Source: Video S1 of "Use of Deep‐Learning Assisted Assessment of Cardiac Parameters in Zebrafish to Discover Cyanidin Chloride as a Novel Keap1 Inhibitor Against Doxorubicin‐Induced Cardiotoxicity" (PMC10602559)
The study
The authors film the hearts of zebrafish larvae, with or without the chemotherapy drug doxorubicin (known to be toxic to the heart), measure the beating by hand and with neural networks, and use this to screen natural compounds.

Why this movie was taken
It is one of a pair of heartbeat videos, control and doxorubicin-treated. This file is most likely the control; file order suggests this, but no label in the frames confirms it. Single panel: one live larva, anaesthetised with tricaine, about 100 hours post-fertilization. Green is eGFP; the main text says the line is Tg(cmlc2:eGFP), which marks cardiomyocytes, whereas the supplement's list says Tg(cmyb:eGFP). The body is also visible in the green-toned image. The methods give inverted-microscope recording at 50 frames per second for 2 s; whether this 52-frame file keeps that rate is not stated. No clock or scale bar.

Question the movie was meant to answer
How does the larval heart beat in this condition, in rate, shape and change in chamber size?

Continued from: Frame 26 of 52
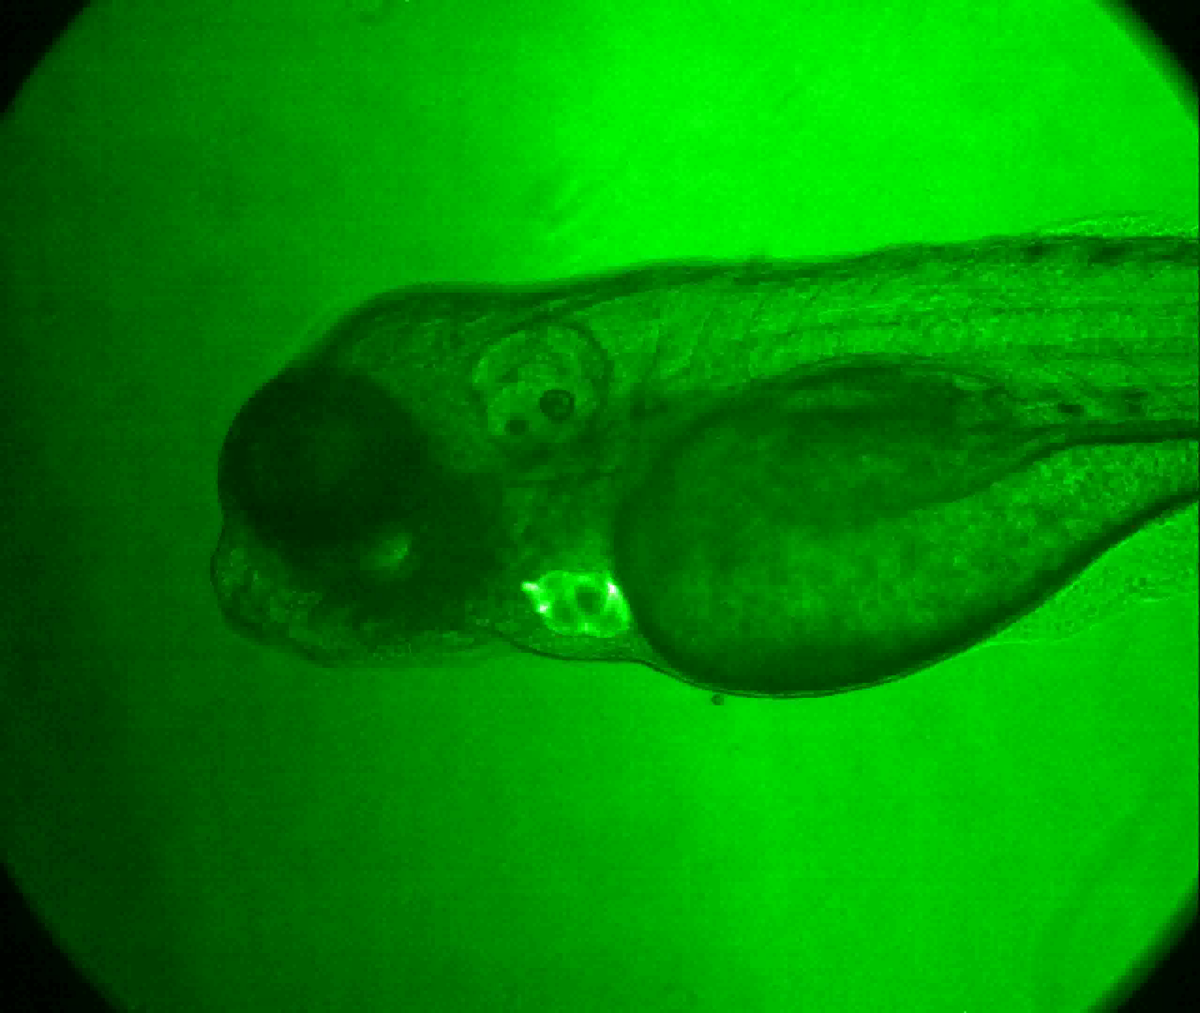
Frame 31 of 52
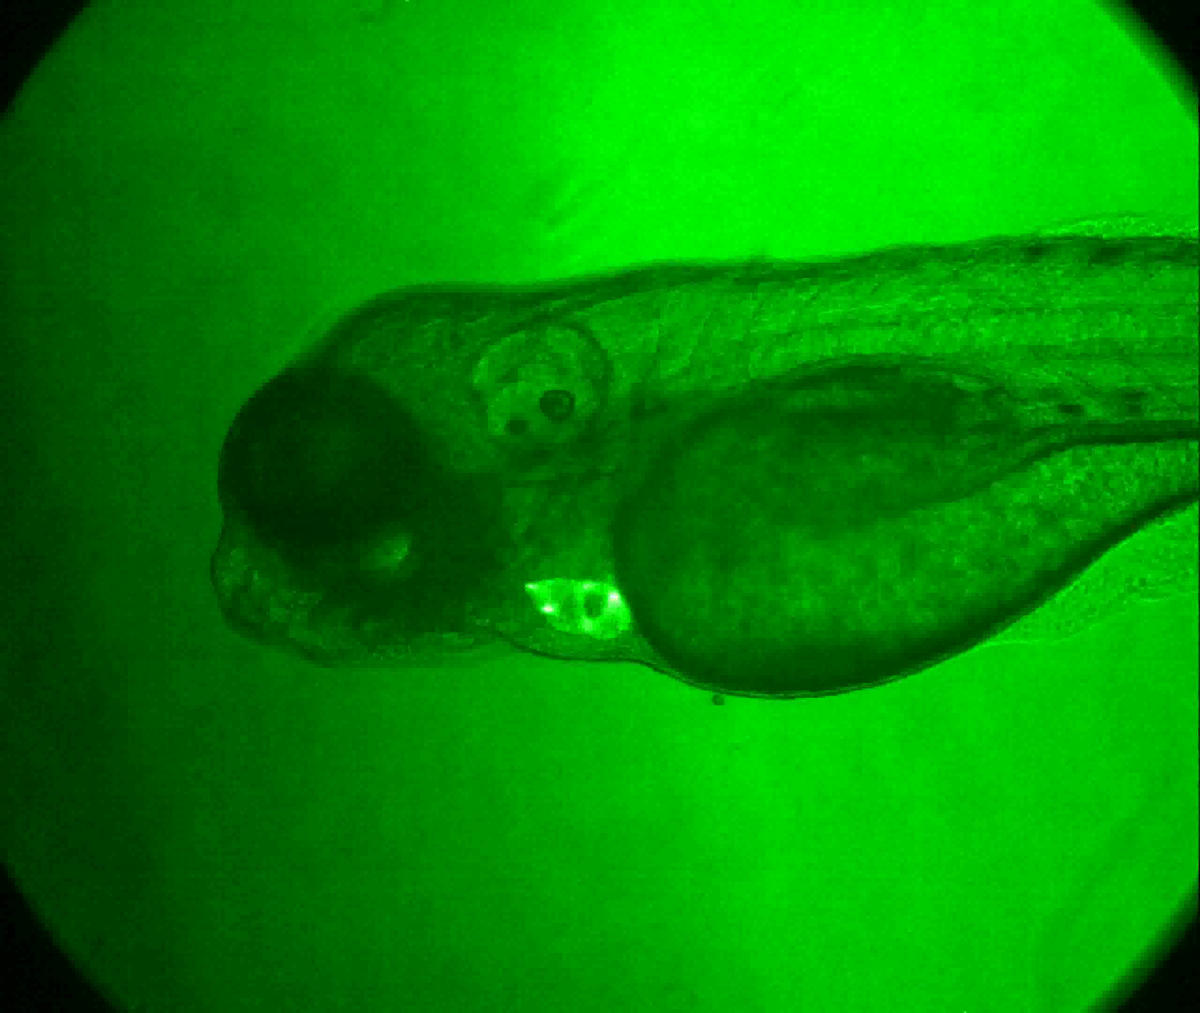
The ventricle has finished filling and contracted again, and the yolk-side part, probably atrium, has filled, stayed broad for a frame longer, then begun to retract. Both parts reach their fullest shape around frames 27–28, with the yolk-side wall stretched toward the pericardial floor. Over the next three steps the ventricle's domed upper wall flattens, its tip draws yolkward and its lumen fades to a dim band, so it probably ejects blood headward. The denser eGFP fits shortening, thickening cardiomyocytes.

The yolk-side filling precedes the stroke, and its outline then shrinks by about 16% while the ventricle ejects, after a delay of roughly one frame. As the ventricle shortens it probably also draws the junction yolkward. The rounded yolk-side lumen moves that way and ends narrower than at frame 26. Both its movement and the late retraction tie the yolk-side region to the ventricular stroke more closely than a separate atrium would predict, unless rotation changes the section we see.

The wedge matches frame 22, nine frames earlier, so ventricular contraction is recurring as regularly as filling, with no missed beat.

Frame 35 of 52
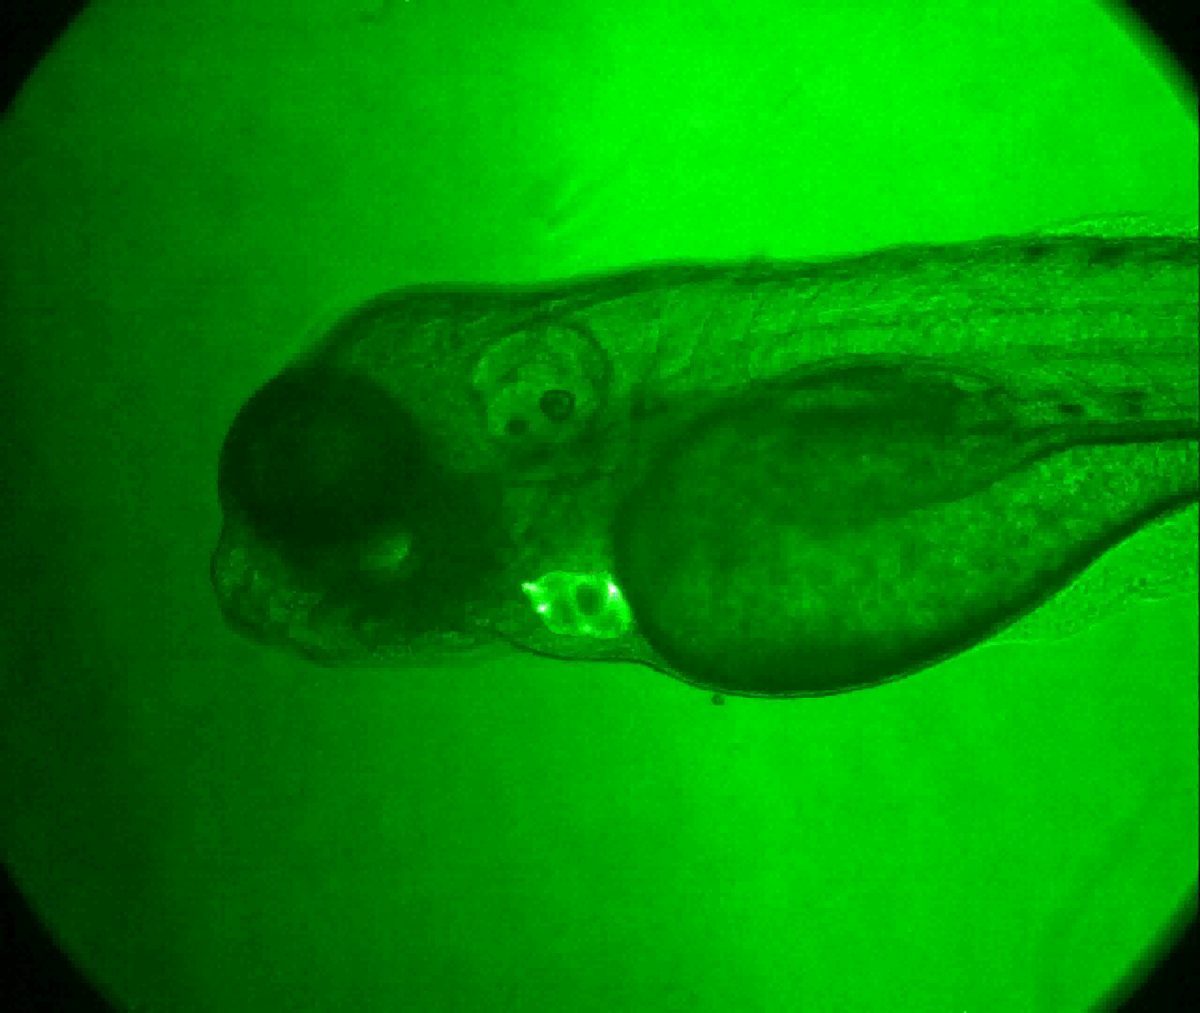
The heart has come through the end of contraction into rapid filling, the ventricle's fourth recorded filling phase. Through frames 32 and 33 the ventricle stays compact while the lower wall of the yolk-side part, probably atrium, rises off the pericardial floor. The ventricle then begins to round in frame 34. In the last step both parts expand, and the yolk-side part, which gains about a fifth in area, expands slightly more than the ventricle. The ventricular tip ends further headward than at frame 31, and the eGFP-bearing wall spreads into a thinner rim around clearer lumens, as expected if relaxing cardiomyocytes are being stretched by blood and recoil.

The rounded yolk-side lumen, narrow at frame 31, is now wide and further headward. It again opens with the ventricle, which supports its belonging to the ventricle or atrioventricular canal, though rotation could still contribute.

Early filling near frames 7, 16, 25 and 34 gives three nearly equal cycles of about nine frames, consistent with steady pacemaking and no dropped beat.

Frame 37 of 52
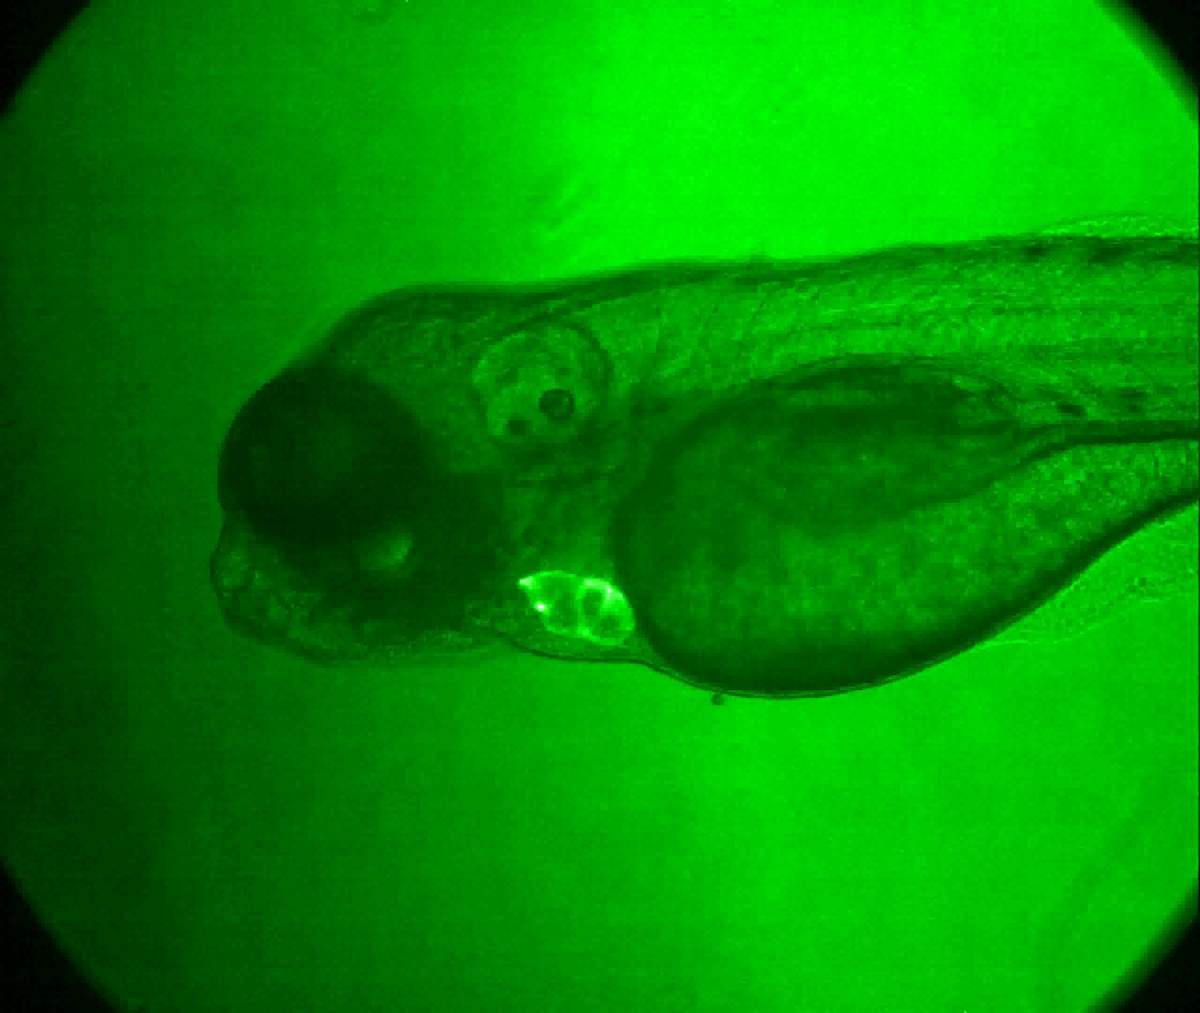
The ventricle completes its fourth recorded filling while the yolk-side part, probably atrium, relaxes and refills, so both parts are again near their fullest. The ventricle's tip moves headward, its lumen lengthens under a thin domed wall, and the groove below the presumed atrioventricular junction flattens. The lower yolk-side wall drops toward the pericardial floor as a second dark space opens behind it, probably the atrial cavity taking in venous blood.

The rounded lumen behaves differently: it narrows as the wall beside it shifts yolkward, even though the ventricle stays wide. That corrects my frame 35 suggestion that it simply follows the ventricle. It may be a section through the atrioventricular canal, narrowing as atrial emptying ends, or a space squeezed or rotated between two filling chambers. Valve closure itself is not resolved.

This full shape recurs about nine frames after frames 27–28, so the rhythm is unchanged.

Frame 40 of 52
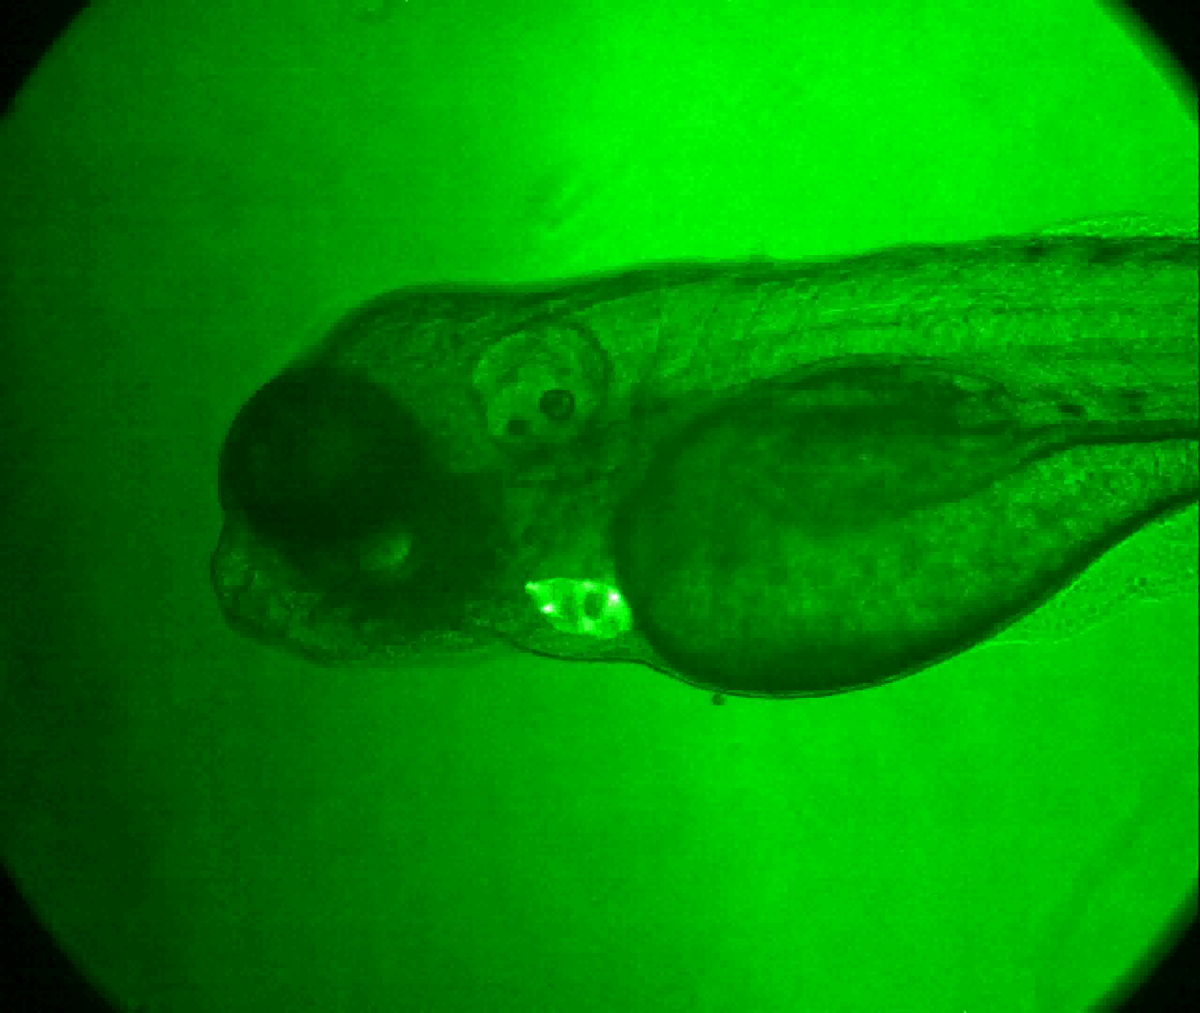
The ventricle has contracted for the fourth recorded time and is probably near the end of ejection. Most of the stroke comes in the first two steps: the domed upper wall flattens, the tip near the outflow tract draws yolkward and the lower wall rises. By frame 40 the movement has slowed and the ventricular lumen is a dim band. The denser eGFP fits shortened, thickened cardiomyocytes holding tension before calcium is cleared.

The yolk-side part, probably atrium, keeps its contact with the yolk, but its lower wall lifts and the second dark space fades as the ventricle contracts. An atrium taking in venous blood should not empty then, so my frame 37 reading of that space as the atrial cavity is doubtful; rotation or overlapping muscle may hide it. The rounded lumen becomes shorter but stays open, so it does not collapse with the ventricular lumen.

This wedge follows the one at frame 31 by nine frames, extending the steady rhythm.

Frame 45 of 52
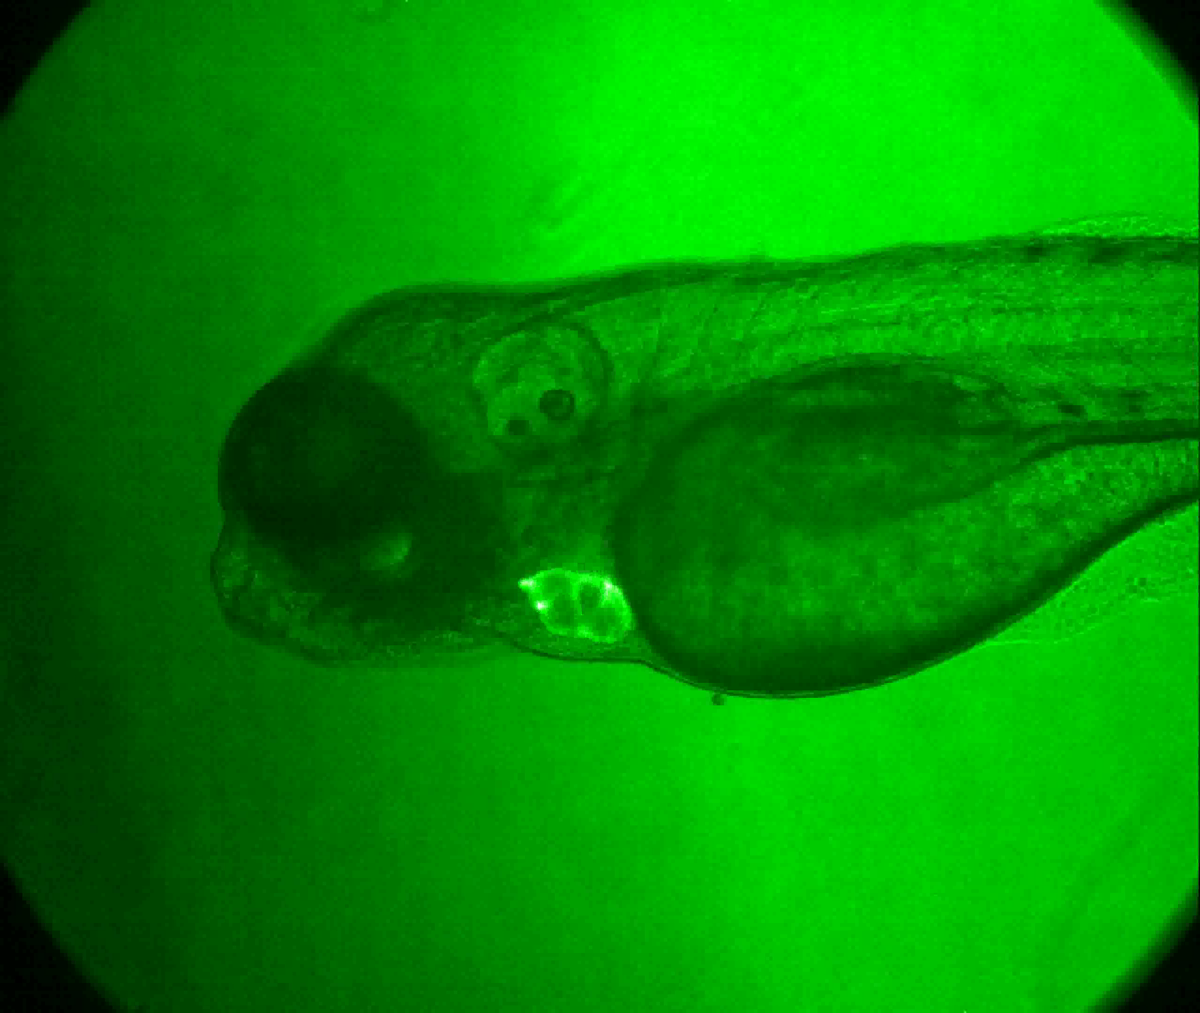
The ventricle has relaxed and refilled for the fifth recorded time, and the yolk-side part, probably atrium, has reopened alongside it. The heart stays compact through frame 42. In frame 43 the ventricle starts to round and grooves mark the presumed atrioventricular junction. Over the next two steps its upper wall domes, its tip moves headward and its lumen lengthens. The eGFP-bearing wall thins to a rim, as expected if cardiomyocytes have cleared calcium and are being stretched by recoil and atrial blood.

The rounded lumen is widest in frame 44, then narrows in frame 45 as the second dark space opens below it and the lower yolk-side wall drops. The same exchange occurred around frames 35–37, so it belongs to the beat rather than to drift. The whole yolk-side part grows by about a quarter in these two steps, in parallel with the ventricle. An atrium refilling that early would have to relax while the ventricle is still filling, so rhythmic twisting or overlap may instead expose the same spaces.

Early filling near frames 7, 16, 25, 34 and 43 now gives four regular cycles of about nine frames.

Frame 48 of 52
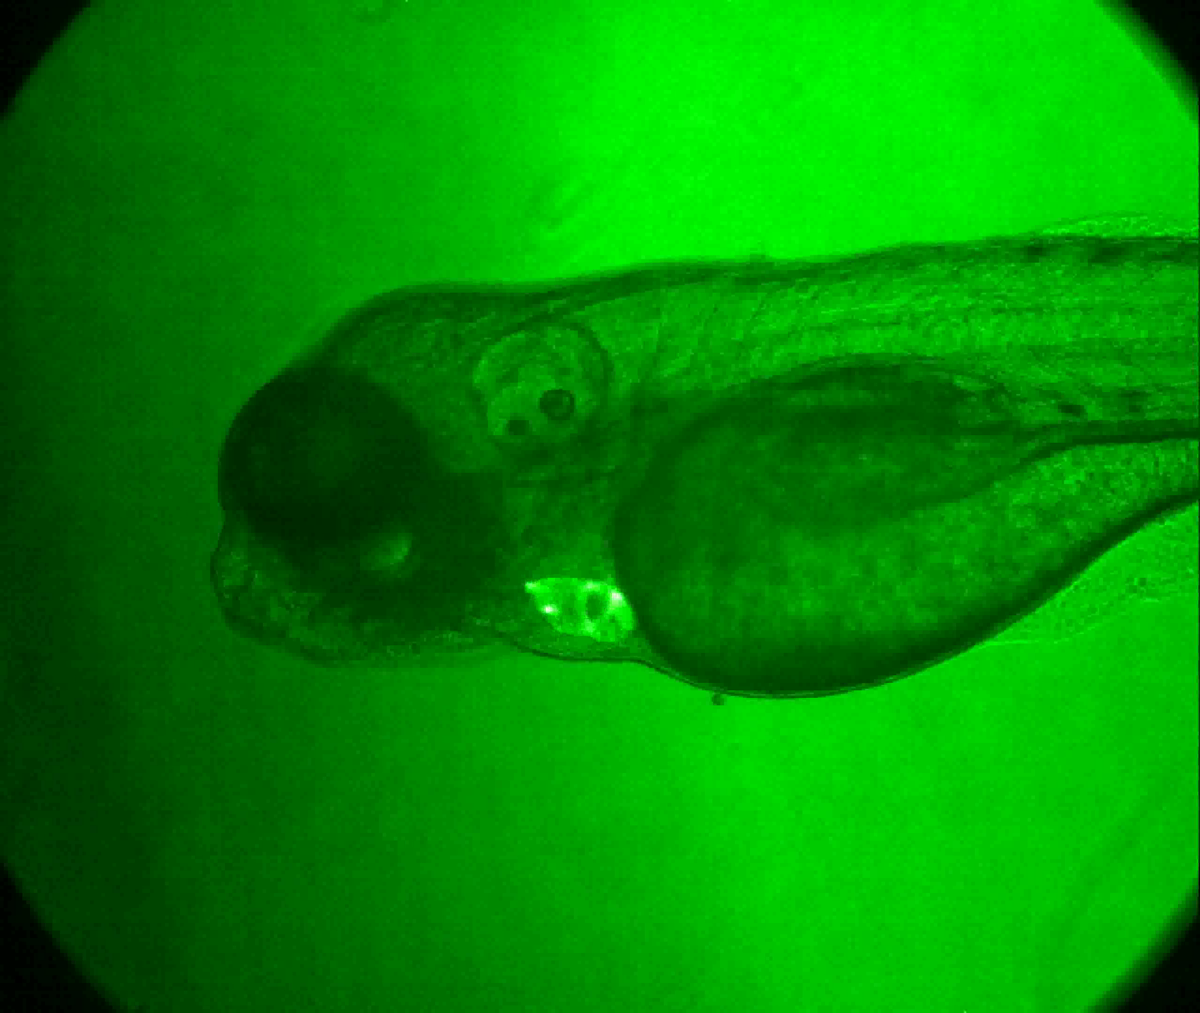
The ventricle has contracted for the fifth recorded time, while the yolk-side part, probably atrium, stays broad against the yolk. The ventricle is still full in frame 46, then shortens mainly over the next two steps. Its domed upper wall flattens, its tip near the outflow tract draws yolkward, and its lumen shrinks to a dim band, so it probably ejects blood headward. The denser eGFP fits cardiomyocytes thickening as calcium-driven cross-bridges shorten their sarcomeres.

The yolk-facing wall ends slightly further toward the yolk, and the wall between the lumens shifts the same way. An atrium still holding or receiving venous blood would fit this, with the contracting ventricle displacing the junction. Yet the second dark space fades again while the rounded lumen stays open, as at frame 40, so twisting or overlapping muscle still obscures atrial volume.

The fullest shape has recurred near frames 27–28, 37 and 46, so ventricular strokes remain regular, with no sign of failing contraction.

